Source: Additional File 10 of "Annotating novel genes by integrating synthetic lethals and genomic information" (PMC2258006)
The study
The authors use a statistical model to pick, from budding yeast synthetic lethality screens with arp1 and jnm1, candidate genes that may act in spindle migration. They then image live deletion strains to test the candidates.

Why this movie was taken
Uba4, which encodes an enzyme needed for protein urmylation, is one of the candidates. The movie shows a uba4Δ cell in metaphase. CFP-Tub1 (tubulin, shown in red) marks the spindle and microtubules; Kar9-YFP (a spindle positioning protein, shown in green) shows where Kar9 is. Across many cells, Kar9 was scored as strongly asymmetric, weakly asymmetric or symmetric between the two sides of the spindle; wild-type and other deletion cells were filmed in the same way. Single merged panel; each frame is a maximum projection of 5 focal slices 0.4 µm apart. 10 frames, 10 s apart. No scale bar or clock is given.

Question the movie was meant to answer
In a metaphase cell lacking uba4, where is Kar9 relative to the spindle and microtubules, and does this change over the recording?

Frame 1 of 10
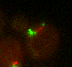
This budding yeast cell has to line up its metaphase spindle with the bud neck before it divides its chromosomes. From other work, Kar9 rides on cytoplasmic microtubules through Bim1 and links their plus ends to the myosin Myo2, which pulls them along actin cables toward the bud. Kar9 normally loads mostly on the microtubules of one spindle pole, usually the older, so only that pole is drawn budward. Dynein and dynactin (which includes Arp1 and Jnm1) form a partly redundant second pathway, so a gene needed when dynactin is missing may act with Kar9. Uba4 activates the ubiquitin-like Urm1, which also supplies sulfur for tRNA thiolation (PMC5349211), and the test is whether Kar9 still chooses a side without it.

Here the spindle is a short CFP-Tub1 bar, as expected in metaphase, lying in the larger cell body about one spindle length from the junction with a smaller body that is probably the bud. It is not yet aligned: it lies roughly 75° off the mother-bud axis, although one pole is clearly nearer the neck. Kar9 is concentrated on that side: a small spot abuts the near pole, and a much brighter, lobed cluster lies beyond it at the presumed neck, probably at microtubule plus ends, though no cytoplasmic microtubule is resolved. A compact Kar9 spot, about a tenth of the total at most, also sits just past the opposite pole, so Kar9 is strongly biased but not exclusive to one side.

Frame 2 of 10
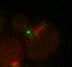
Kar9 remains strongly biased to the neck side of the spindle, but within 10 s the large lobed cluster has given way to one compact, bright spot lying farther from the near pole, with only faint Kar9 around it. The spot is probably Kar9 on the plus end of a microtubule reaching the neck region. The lobes may have been several plus ends, or one end caught in successive positions, that have since shortened, converged or released Kar9. The microtubule itself is still not resolved, so growth cannot be separated from sideways sweeping.

The near side has lost more than half of its Kar9 signal, while the diffuse cell signal fell by roughly a third, so bleaching or exposure explains only part of the loss unless focus also shifted; Kar9 fades sharply in the neighbouring cell too. At the opposite pole Kar9 has spread from a spot into a streak but kept about three-quarters of its signal, so that pole now holds roughly a sixth of the total. The bias has therefore weakened slightly. The CFP-Tub1 spindle keeps about the same length, angle and place, so the Kar9 rearrangement has not visibly pulled it budward.

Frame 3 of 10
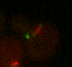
Kar9 has probably swung sideways with a cytoplasmic microtubule tip: over 10 s the bright spot moved along the near edge of the mother cell, away from the presumed neck, while staying on the same side of the spindle. The CFP-Tub1 spindle is about as long as before but has pivoted by roughly 15° in the same sense, which suggests, without proving, that the microtubule and its pole are mechanically linked. Random turning of the nucleus could also do this. Either way, the spindle now lies almost exactly across the mother-bud axis, so this is not a productive pull toward the bud. In wild-type cells, microtubules also pivot about the pole, which may help them search for cortical anchor sites (PMC3983083).

The Kar9 spot is dimmer and wedge-shaped, with a weak tail back toward its earlier position, as if it moved during the exposure or holds more than one tip. Patchy faint Kar9 lies between it and the near pole, perhaps along the unresolved microtubule. A faint streak, about a tenth of the Kar9 signal, persists at the far pole, so asymmetry remains strong but incomplete.

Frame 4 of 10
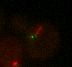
Kar9 is now probably following the plus end of a shortening cytoplasmic microtubule: within 10 s the bright spot has drawn in from the mother cell's edge to a little over half its former distance from the near pole. The near pole has barely moved. Had the tip been held at the cortex while it shortened, the pole should have been pulled outward, so this looks more like an end that let go and shrank freely. A microtubule tilting up or down would also look shorter in projection, and the microtubule itself is still unresolved.

The Kar9 wedge has become one compact spot, consistent with a single tip or a tight bundle. Dim Kar9 remains just beyond the near pole, while the far-pole streak is no longer detectable, so asymmetry looks stronger, though bleaching or focus could hide a weak pool. The spindle keeps its length and roughly its new angle. CFP-Tub1 is now fainter at mid-spindle, as expected when short kinetochore microtubules cluster near each metaphase pole, though noise could contribute.

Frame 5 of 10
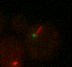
Kar9 continues to draw in toward the near pole, so its cytoplasmic microtubule is probably still shortening, though more slowly. The main Kar9 signal now lies about two-thirds as far from the pole as it did 10 s ago, having covered roughly half the distance of the previous step. Continued retreat over two intervals favours depolymerization over a brief tilt, although the microtubule remains unresolved. In other work, Kar9 stays on plus ends as they shrink (PMC9859758), so following a retreating tip is normal behaviour for it.

The compact Kar9 spot has become a dimmer patch with an arm reaching under the pole, while the total Kar9 on this side falls only slightly. The tip's Kar9 is therefore more likely merging with the pool beside the pole than leaving, or two short microtubules may overlap.

A weak Kar9 spot is again visible at the far pole, about a tenth of the total, so its earlier absence was probably a detection limit; asymmetry stays strong but incomplete. The spindle keeps its length and, within a few degrees, its angle across the mother-bud axis, so no pull shows. CFP-Tub1 no longer dips at mid-spindle, so that gap was weak evidence for kinetochore microtubule clusters.

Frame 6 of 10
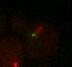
Kar9's retreat toward the near pole has stopped: its main signal stays at about the same distance as 10 s ago, so the cytoplasmic microtubule carrying it has probably paused or been rescued from shortening. Kar9 has also gathered into a brighter, two-lobed cluster, with the smaller lobe reaching back toward the near pole, roughly in line with the spindle. The arm that ran under the pole is gone, leaving only a faint patch there. Two short microtubules may have converged into one bundle, or one may have swung into line with Kar9 on both its tip and shaft.

The total Kar9 on this side is unchanged although its peak is brighter, so the cluster has drawn together existing Kar9 rather than recruited more, and the earlier dimming at the peak was largely spreading. Kar9 at the far pole is again undetectable, so the bias remains strong. CFP-Tub1 is weaker in the near half of the spindle, possibly from tilt out of focus. The spindle's angle and place hardly change, so the more concentrated Kar9 cluster has not yet produced a visible budward pull.

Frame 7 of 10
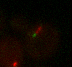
Kar9 has resumed its move inward, so its cytoplasmic microtubule is probably very short now, after what looks like only a brief pause. The brightest Kar9 now abuts the near spindle pole, and a dimmer lobe extends outward where the main signal was 10 s ago. Tip shortening with Kar9 left on a second short microtubule would fit, as would Kar9 shifting along one shaft or the microtubule tilting in depth.

The gap also closed from the spindle's side: CFP-Tub1 reaches slightly farther toward Kar9. Its near half has regained signal, which supports the earlier tilt or focus explanation, and so this small shift is not clear evidence of a pull. Spindle length and angle barely change.

Kar9 is dimmer overall. A very faint streak is visible again just past the far pole, and a faint patch lies toward the presumed bud, possibly another microtubule tip but close to noise. Kar9 therefore remains strongly, though perhaps not completely, asymmetric without Uba4.

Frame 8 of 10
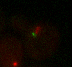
Kar9 has stopped retreating and swung toward the presumed bud, so its cytoplasmic microtubule has probably swept around the near pole, perhaps regrowing a little. The brightest Kar9 no longer abuts the pole. It is a compact, elongated spot beside it, slightly farther out and pointing roughly budward, while a dimmer patch stays just beyond the pole, nearly in line with the spindle. This could be two microtubules with unequal Kar9, or Kar9 on the tip and base of one bent microtubule.

The spindle turns about 13°, its near pole scarcely moving while the far end swings toward the neck. Its axis leaves the crosswise position slightly, but in the sense that would bring the Kar9-poor pole to the bud first, so Kar9's budward swing has not pulled its own pole along. A pull on the far pole, or random nuclear turning, would fit. CFP-Tub1 looks shorter, dimmer and broader, probably from tilt or movement during the focal stack. No Kar9 is detectable at the far pole, so strong asymmetry persists without Uba4.

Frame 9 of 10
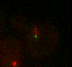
The spindle makes its largest turn, about 30° in 10 s in the same sense as before, and its Kar9-poor pole becomes the one nearer the presumed neck. That pole swings about half a spindle length, closing to roughly two-thirds of its former distance from the neck. The Kar9-rich pole shifts about a quarter of a spindle length away from it. The axis is now about 45° off the mother-bud axis instead of about 75°, so alignment has improved, but with the opposite pole leading from the one Kar9 marks. A pull on the far pole, by dynein or by Kar9 too weak to see, would fit; so would random rotation and drift of the nucleus.

Kar9's budward swing did not last. Its brightest signal is a single compact spot just beyond its pole, almost in line with the spindle, and the total has fallen by almost half. The microtubule that held the budward spot has probably shortened or swung back, leaving Kar9 on a very short tip or at the pole itself; one seen nearly end-on would look similar. CFP-Tub1 is again a narrow bar of metaphase length, supporting the earlier tilt or movement explanation. A very faint Kar9 signal near the neck is close to noise, so strong asymmetry persists without Uba4.

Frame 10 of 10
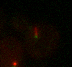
Kar9 stays on the same spindle pole but is less concentrated there. The compact spot has become a dimmer wedge abutting the pole, with a short arm to the bud's side and a weak haze over the near half of the spindle. Kar9 has probably spread over one or two very short cytoplasmic microtubules. The total falls by only about a fifth and the neighbouring cell's Kar9 brightens, so a focus shift may contribute and loss from the pole is not shown.

The spindle has stopped turning and keeps its metaphase length, with its Kar9-poor pole still leading toward the neck. The faint Kar9 signal at the presumed neck is now stronger, with a peak about a quarter as bright as the near-pole signal, though only modestly above noise. It lies nearer the leading pole, so it could sit on that pole's microtubules, but its origin is not resolved.

Over 90 s, then, Kar9 changes its distance and direction but not its dominant pole. Uba4 is not strictly required for a strong Kar9 bias in this cell, yet the spindle has turned the unmarked pole toward the bud. In wild-type cells, too, most asymmetric spindles are not stably aligned at any one time (PMC7895971). Whether Uba4 changes how often asymmetry fails needs the many-cell scores.

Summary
Budding yeast align the metaphase spindle with the bud neck. From other work, Kar9 loads mainly on the cytoplasmic microtubules of one spindle pole and links their plus ends to Myo2, which pulls along actin toward the bud; dynein and dynactin form a partly redundant pathway. In this uba4Δ cell, Kar9 began (0 s) as a large cluster at the presumed neck, with smaller spots at both poles. By 20 s its main spot had moved along the mother's edge. From 30 to 60 s it drew in to the same pole, pausing near 50 s, probably as a microtubule shortened. It swung briefly budward at 70 s, then returned to sit just beyond that pole at 80–90 s. The CFP-Tub1 spindle kept its metaphase length but turned by roughly 60°: about 15° by 20 s, then about 45° after 60 s, most of it between 70 and 80 s. It began nearly across the mother-bud axis (about 75° off) and ended about 45° off, better aligned but with its Kar9-poor pole leading. The Kar9-rich pole was never visibly pulled to the neck.

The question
Kar9 stays mostly on one side of the metaphase spindle throughout, so this cell keeps a strong bias without Uba4. The bias is not absolute: the opposite pole held about a tenth of the Kar9 signal at 0 s, a sixth at 10 s and a tenth at 20 and 40 s, and was at or near background afterwards. Three wild-type cells filmed in the same way show no distinct far-pole spot, and another study puts the wild-type minor side near 5% by a different measure (PMC9859758). Unequal spots at both poles might be scored as weakly asymmetric, so the study's class for this cell cannot be read from the movie. What changes is Kar9's distance and direction: far from the pole in frames 1–3, drawn in by frame 7, beside the pole in frame 8, against it in frame 10. Where Kar9 sits on microtubules is answered only partly, because no cytoplasmic microtubule is resolved. One cell cannot show whether losing Uba4 alters asymmetry or alignment; that needs the many-cell scores.

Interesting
1. The Kar9-poor pole swings toward the neck (frames 7–9) while the Kar9-rich pole first stays still, then backs away by about a quarter of a spindle length. Dynein or unseen Kar9 may pull the Kar9-poor pole; random nuclear rotation is equally possible. The turn is clear, its cause uncertain. Brighter tubulin imaging in wild-type, uba4Δ, kar9Δ and dynein mutants, with a bud-neck marker, would test this.

2. The large Kar9 cluster shrinks by more than half within the first 10 s and never recovers its size. Its microtubule ends may have let go of the neck and shed Kar9. One of the three wild-type cells does much the same over the same interval, so this is not specific to losing Uba4, and bleaching, exposure and focus contribute. Low-light imaging of Kar9 with Bim1 or Myo2 would separate these.

3. A faint Kar9 signal at the presumed neck, nearer the Kar9-poor pole, appears in frame 9 and strengthens in frame 10 as that pole leads. Kar9 could be loading on the other pole's microtubules, perhaps before a switch. Confidence is low. In wild type, some spindles (20 of 132) fluctuate between symmetric and asymmetric Kar9 (PMC7895971), so longer recordings with an old-pole marker would show whether dominance switches, and more often without Uba4.

